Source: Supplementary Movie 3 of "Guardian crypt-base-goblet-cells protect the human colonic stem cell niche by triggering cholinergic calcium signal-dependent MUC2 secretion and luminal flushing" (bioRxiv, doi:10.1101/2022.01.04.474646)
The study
The authors use human colonic crypts and crypt-like organoids, grown in Matrigel from patient tissue, to study cholinergic input, intracellular calcium and mucus and fluid secretion at the crypt base.

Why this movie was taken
To image calcium in a living organoid whose goblet cells can be recognised. The heterozygous MUC2::mNEON knock-in tags the mucin MUC2, marking goblet cells (green). The organoid is loaded with the calcium dye Calbryte-630 and stimulated with carbachol (10 µM), an acetylcholine analogue. Single panel, confocal: an opening green mNEON image fades into a pseudocolour series of Calbryte-630 F/F0 (fluorescence relative to baseline). No colour key is visible; blue is presumably low and red high. White outlines in the calcium frames seem to match the green cells, but this is not stated. Stated time 120 s; the last frame reads 120 s. The moment of carbachol addition is not given. Scale bar unlabelled (25 µm in the related figure).

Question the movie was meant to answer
Does calcium change in this crypt base with carbachol, and if so where and when, in mNEON-positive and mNEON-negative cells?

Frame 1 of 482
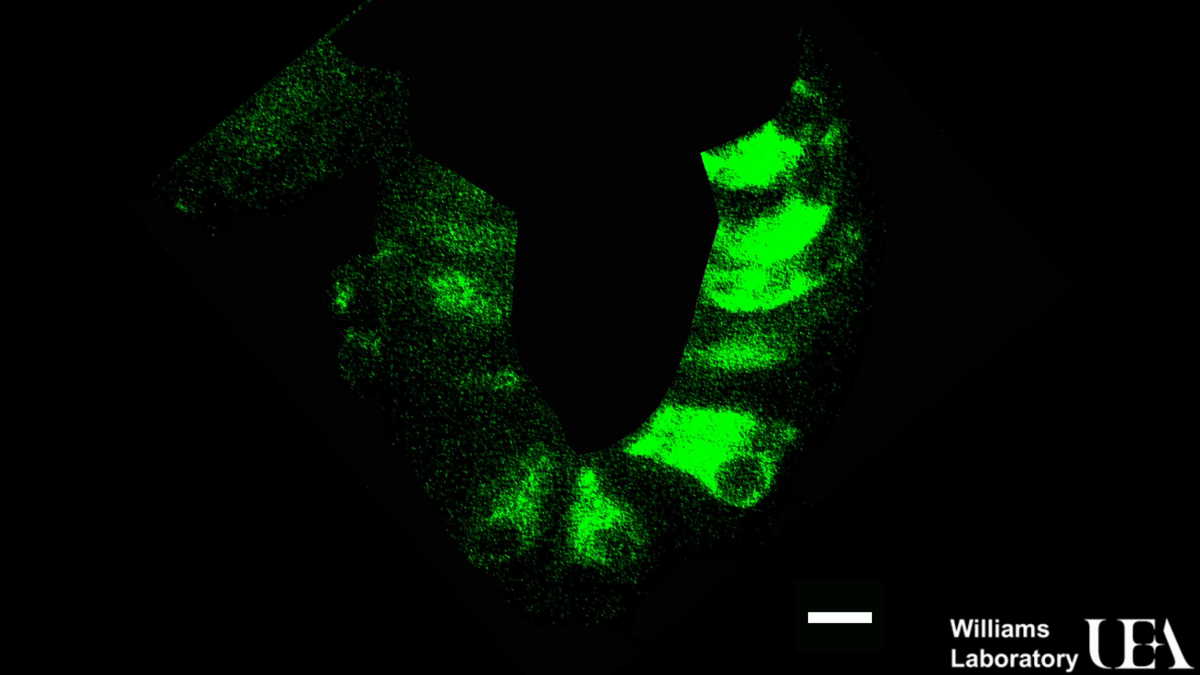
This crypt-like organoid is a single-layered epithelium folded into a blind-ended base, with apical faces toward the central lumen and basal faces toward the Matrigel. Goblet cells package the gel-forming mucin MUC2 into granules beneath the apical membrane. Their mNEON-negative neighbours probably include stem, progenitor and absorptive cells, though nothing here identifies them.

In colonic epithelium generally, acetylcholine acts on muscarinic receptors, largely M3, and through Gq and phospholipase C makes IP3, which releases calcium from internal stores. That calcium can trigger mucin granule fusion and promote the chloride and fluid secretion that helps mucus hydrate and expand. Carbachol will test whether, where and in which cells calcium rises.

For now the frame shows only MUC2-mNEON, so it maps goblet cell identity and says nothing about calcium. Along one wall and toward the base, several goblet cells are packed with mucin; one has its store tapering to the lumen and a mucin-free, rounded nucleus on the basal side. Two cells at the very base and a few on the opposite wall hold less signal, perhaps because they are less mature, partly emptied or only grazed by the optical section. The lumen's blank, straight-edged outline looks masked, so already secreted mucus cannot be judged.

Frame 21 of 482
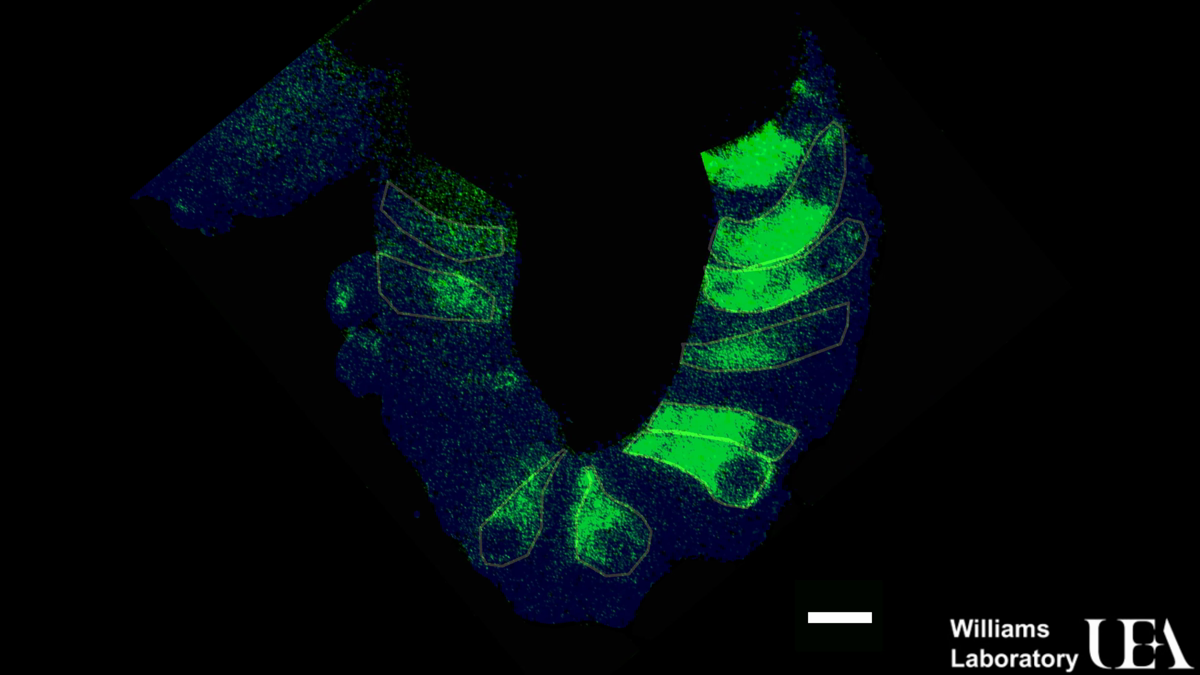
The epithelium starts from an even calcium map. As that map fades in, goblet cells and mNEON-negative neighbours share the same low Calbryte-630 level, with no hot cell or wave along either wall or at the base. Epithelial cells generally hold cytosolic calcium low by pumping it into the endoplasmic reticulum and out across the plasma membrane, leaving a loaded store for IP3 to release. F/F0 sets each region to its own baseline, so this evenness does not mean equal resting calcium in every cell type, and what is fading in appears to be one calcium image, so it cannot show how long the tissue had been quiet.

The mNEON dims everywhere together as the images cross-fade, so it is not mucin release. The outlines add anatomy: the large mucin mass beside the base is drawn as two abutting goblet cells, only one showing the rounded basal nucleus, and the two basal goblet cells narrow from a nucleus-bearing body toward the lumen. At least one mucin-rich cell higher up is not outlined, so unoutlined does not mean mNEON-negative.

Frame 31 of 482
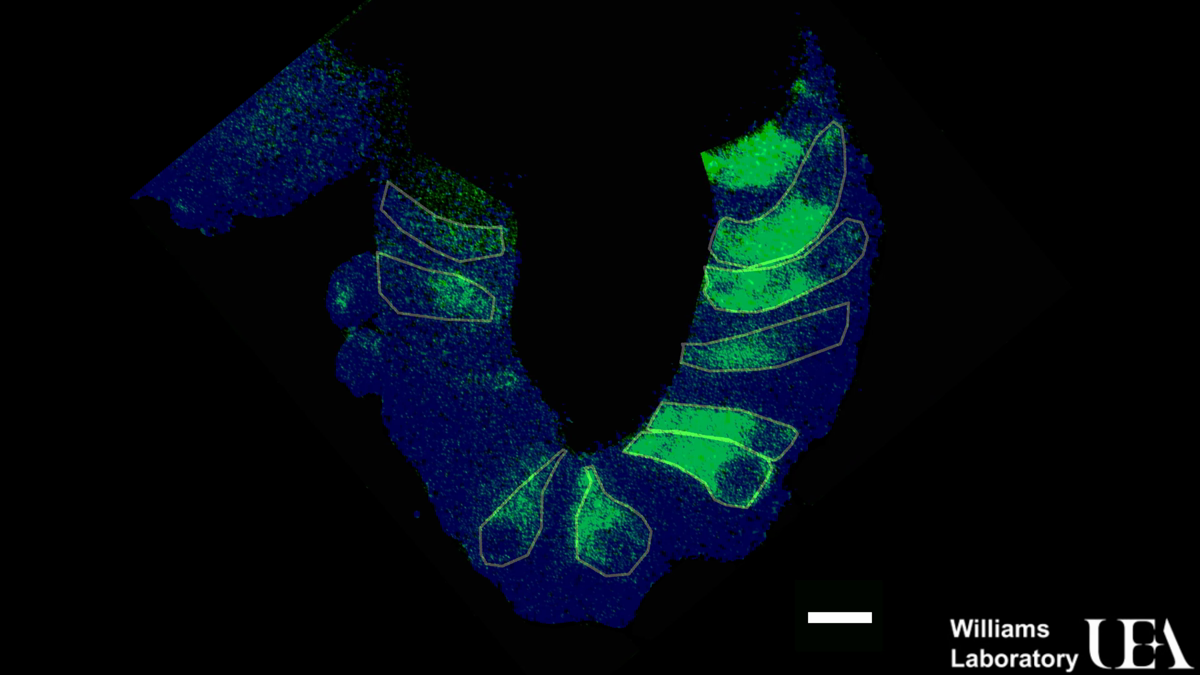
The epithelium keeps the same even calcium map: no cell, outlined or not, departs from its neighbours in Calbryte-630 F/F0. The map strengthens evenly over both walls and the base while MUC2-mNEON fades in step. That is still the cross-fade between two still images, so it shows neither a calcium rise nor mucin loss, and it cannot establish that the cells stayed at rest.

Because the two images overlap, the outlines can be checked against mucin. They fit most goblet cells well, but mNEON spills beyond the outline of the basal goblet cell on the sparsely labelled side, chiefly from its lumenal half toward the neighbouring cell on that wall, and a small mucin patch near the lumen higher on the same wall has no outline. These could be neighbouring goblet cells, grazed goblet cells or mucin signal from just out of the plane. A later calcium signal just outside an outline therefore cannot automatically be assigned to an mNEON-negative cell.

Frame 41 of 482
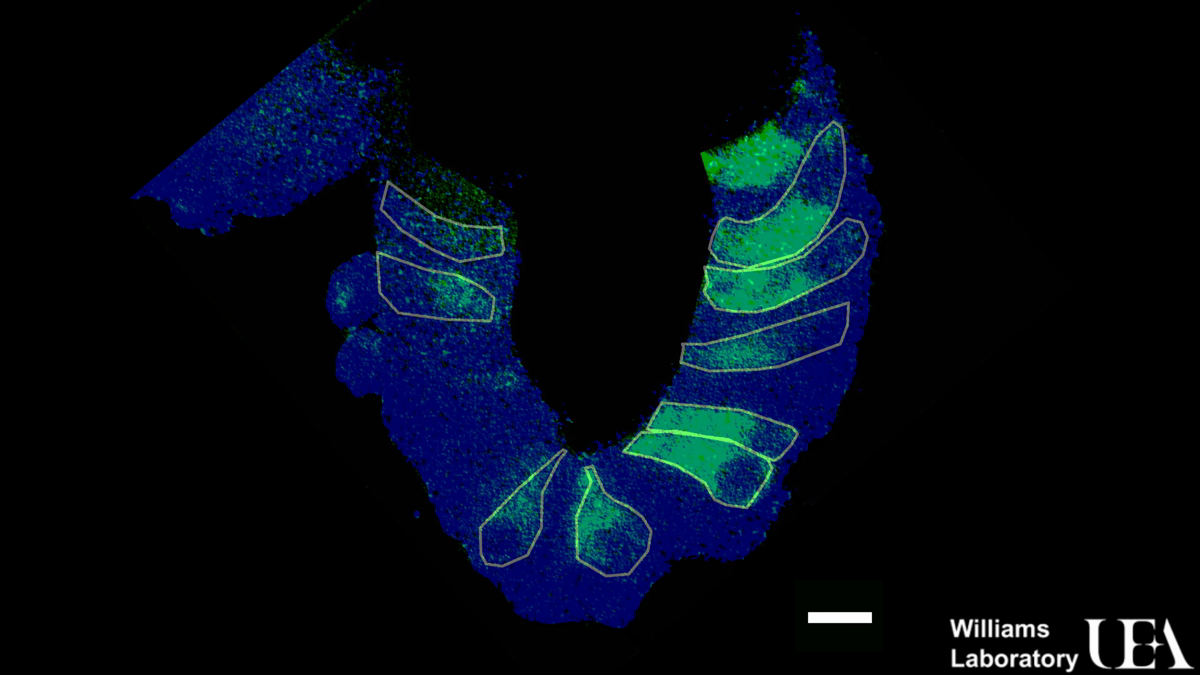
The epithelium shows no response yet: goblet cells and their mNEON-negative neighbours share the same low Calbryte-630 F/F0, from the base up both walls. Nothing indicates that stores have begun releasing calcium. The apparent intermediate level inside mucin-rich goblet cells follows the MUC2 stores, sparing the rounded nuclear region of the goblet cell beside the base. It is therefore the fading mNEON image overlapping the calcium map, not a goblet-specific calcium rise.

The calcium image is probably a single frame held during the cross-fade, and the mNEON image with it. This supports a uniform starting state, but cannot show how long it was stable, rule out spontaneous calcium activity before carbachol, or say whether granules were being released.

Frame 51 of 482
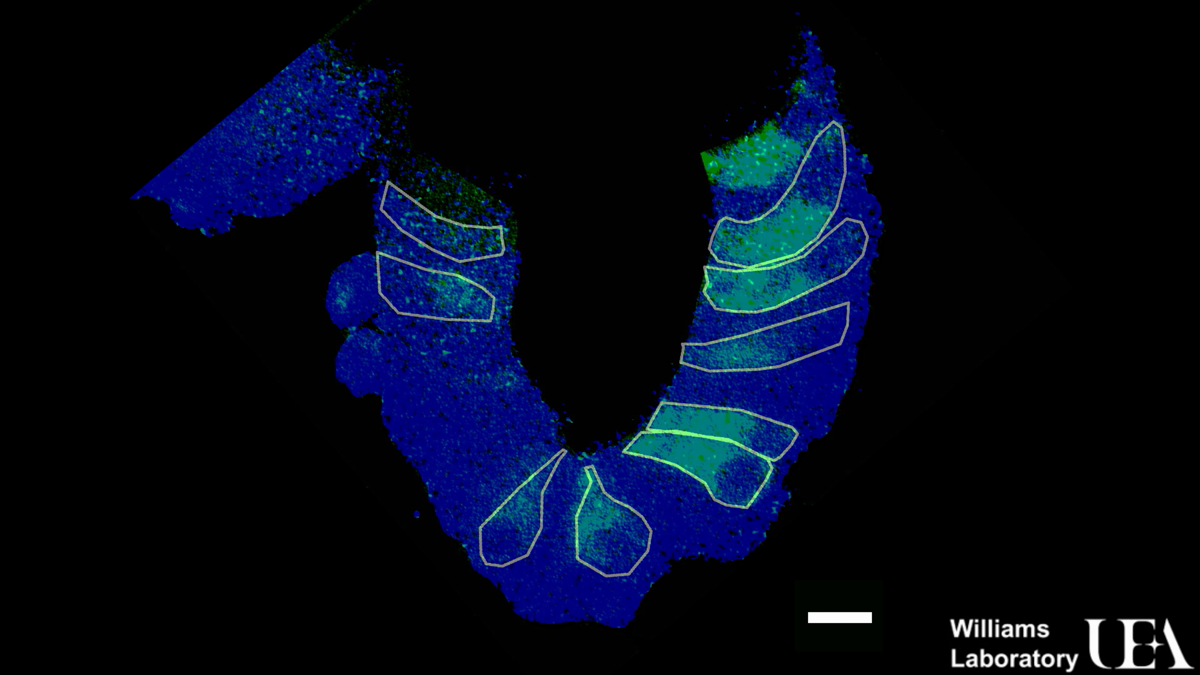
The organoid shows no calcium response over this interval: goblet cells and their mNEON-negative neighbours still share one low Calbryte-630 level, from the base up both walls. The mucin-filled parts of the goblet cells keep shifting toward that same level as MUC2-mNEON fades, without shrinking, changing outline or spilling toward the lumen, so neither calcium release nor granule discharge is evident. The fine speckle seems to keep its positions while the calcium map strengthens, which supports my suggestion that one calcium image is being held through the cross-fade; this interval therefore probably adds no physiological time.

Small bright flecks now stand out in the upper part of the sparsely labelled wall and the tissue beyond it. They are scattered, far smaller than cells, and follow no cell shape, so they are more likely F/F0 noise where dye signal is weak than local calcium release. A real response there would need to fill a cell or spread through it.

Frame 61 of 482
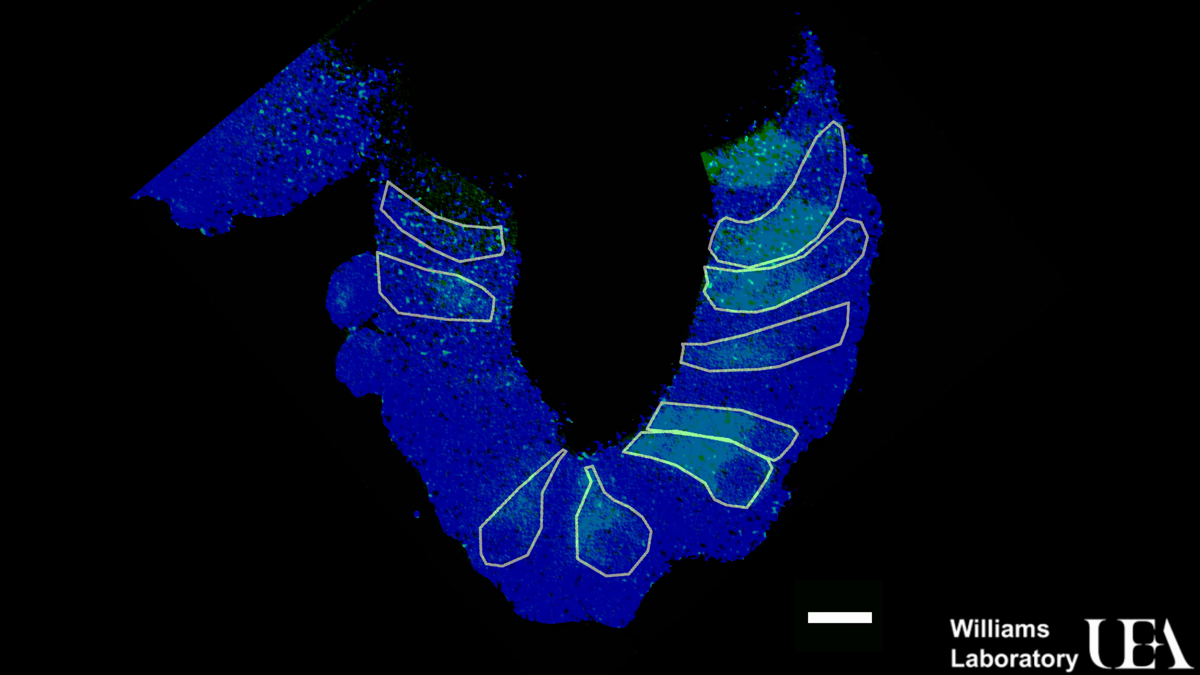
The organoid still shows no calcium response. Goblet cells and their mNEON-negative neighbours keep a common low Calbryte-630 F/F0 from the base up both walls, and no cell or group of cells breaks away from it. The mucin-filled parts of the goblet cells move closer to that level as MUC2-mNEON fades further. The stores keep their full extent, and the rounded nuclear region of the goblet cell beside the base stays distinct, so this is still the cross-fade and not granule release.

The small flecks in the sparsely labelled wall remain in the same places and neither spread nor fill a cell. Real calcium puffs would come and go, and fresh noise would reshuffle, so their fixed pattern best fits one calcium image still being held. This interval therefore probably adds no physiological time, and it says nothing yet about whether these cells respond to carbachol.

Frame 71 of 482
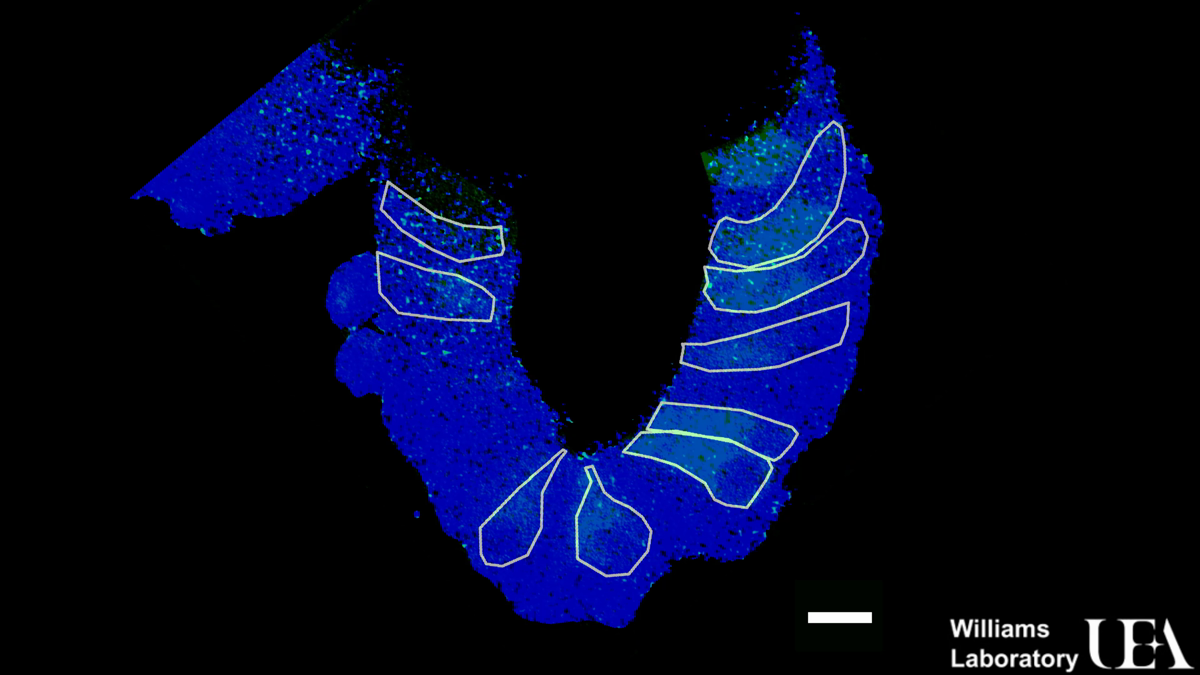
The organoid still shows no calcium response. Goblet cells and mNEON-negative neighbours, at the base and up both walls, stay at the same low Calbryte-630 F/F0, and the small flecks in the sparsely labelled wall keep their positions. The slight strengthening of the calcium map is shared by the whole epithelium and the rounded bodies on its basal side, as expected if one image is still fading in rather than cells releasing calcium.

MUC2-mNEON has faded further in every labelled goblet cell at once, and roughly a third of it remains, filling the same apical stores around the same nuclear region. Granule release would more likely differ from cell to cell and shrink the stores from the lumenal side, so this is the fade and not secretion; a fading still image cannot say whether the mucin is still in place. The remaining overlay can still mimic a small calcium rise inside mucin-rich goblet cells.

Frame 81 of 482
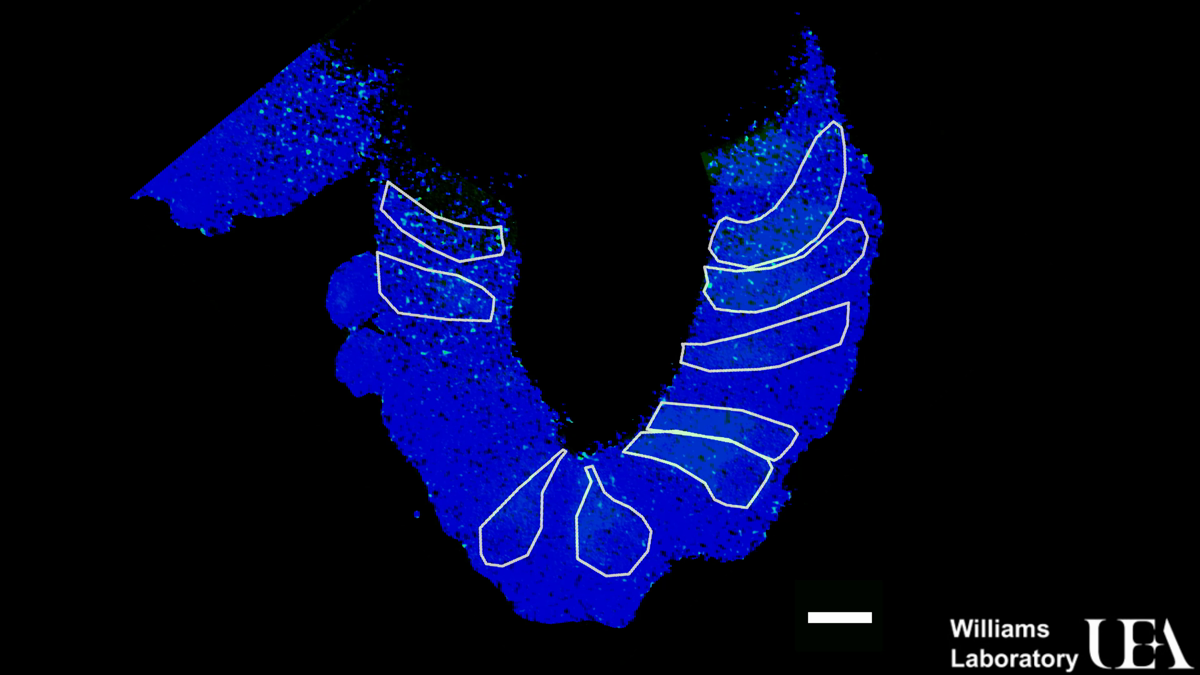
The organoid shows no visible calcium response over this interval. Goblet cells and mNEON-negative neighbours still share one low Calbryte-630 F/F0, and no cell at the base or along either wall rises above the rest. The flecks hold the same positions, including the few at the lumenal edge of the base, so this is probably still the same calcium image and adds no physiological time.

The remaining MUC2-mNEON dims in all labelled goblet cells together and still fills the same apical stores, most clearly in the abutting pair beside the base. That uniform dimming is the cross-fade and carries no information about granule release. Enough overlay persists in those mucin-rich cells to mimic a slight calcium elevation, so goblet cells and their neighbours cannot yet be compared for small differences.

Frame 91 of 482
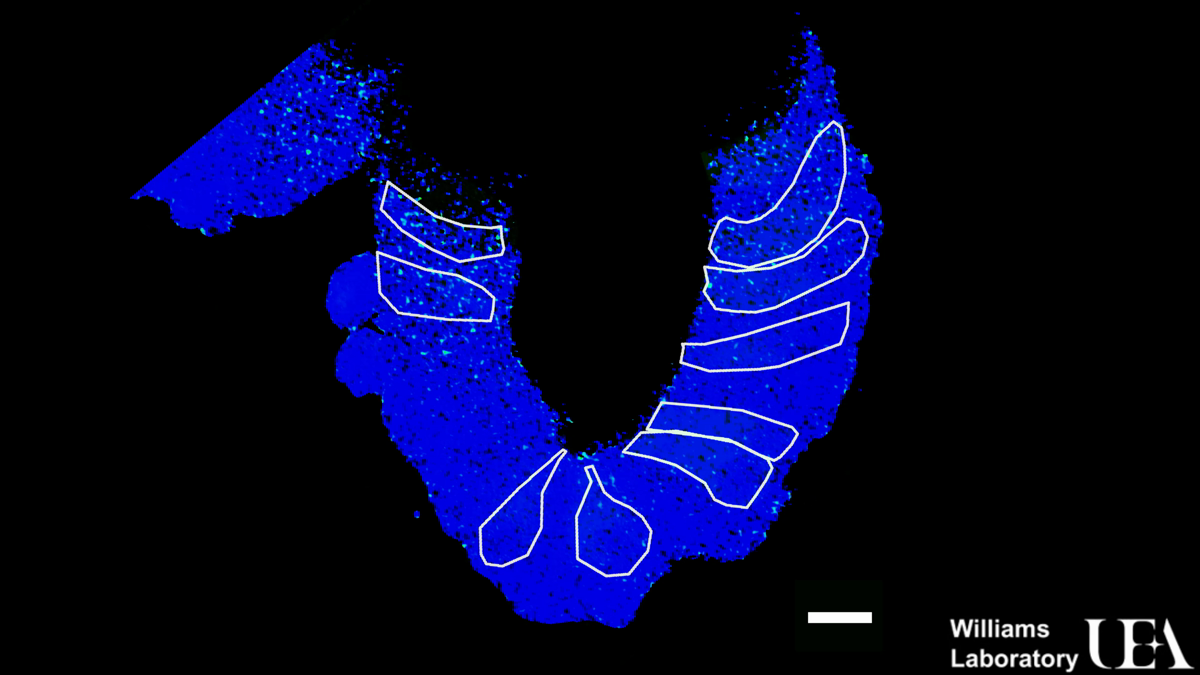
The organoid still shows no calcium response: goblet cells and mNEON-negative neighbours, at the base and up both walls, share one low Calbryte-630 F/F0. The flecks at the lumenal edge of the base and in the sparsely labelled wall keep their positions, so this is probably still the held image, with no physiological time added.

As MUC2-mNEON fades almost completely, the goblet cells come to match their neighbours, leaving only a trace over the mucin stores of the abutting pair beside the base. This supports the earlier reading that their intermediate level was overlaid mucin signal, not higher calcium. The match does not show equal resting calcium, because each region is scaled to its own baseline. The mNEON served only as a map taken at one moment, so mucin release was never followed here; from now on the outlines carry goblet cell identity, and only calcium can be followed.

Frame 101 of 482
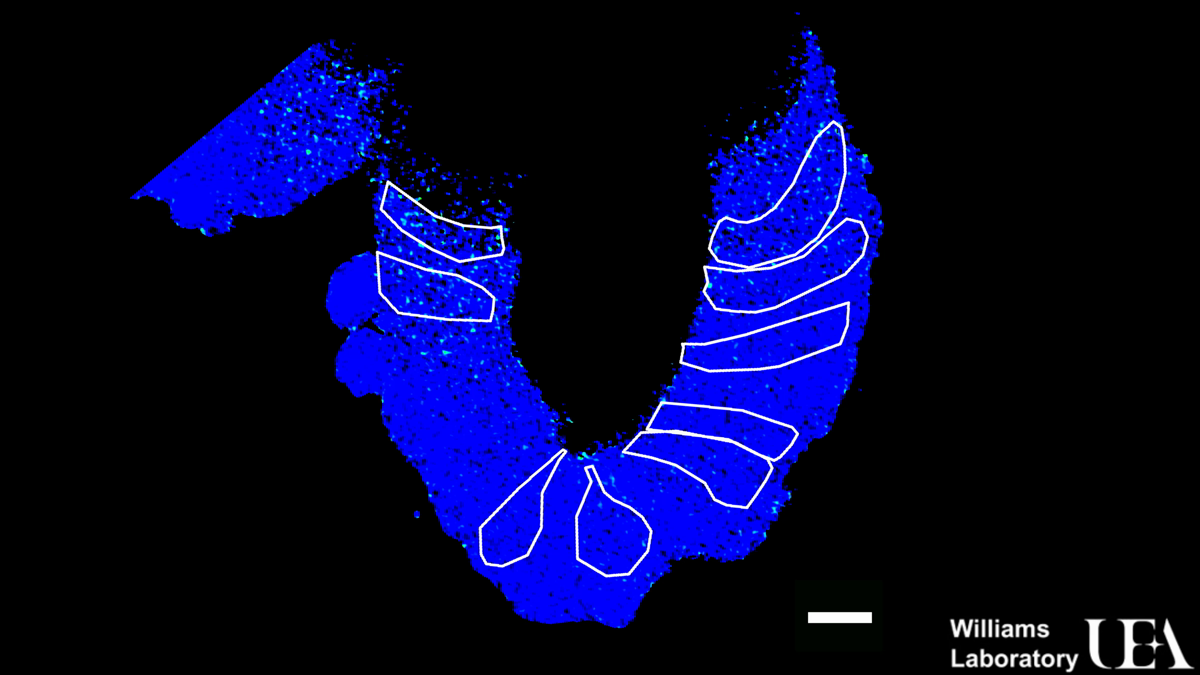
The organoid shows no calcium response over this interval: goblet cells and their mNEON-negative neighbours hold the same low Calbryte-630 F/F0 from the base up both walls. The last trace of MUC2-mNEON over the mucin stores of the abutting pair beside the base has gone, and those cells now match the tissue around them. Their earlier slight elevation was therefore overlaid mucin signal, as suspected, and not goblet-specific calcium.

The flecks at the lumenal edge of the base and in the sparsely labelled wall have not moved, so this is probably still the held image with no physiological time added. What it provides is a clean starting map. With the overlay gone, a rise that fills a cell or spreads between cells can be read as calcium in either cell type, though the noisier upper walls will hide small changes better than the base will.

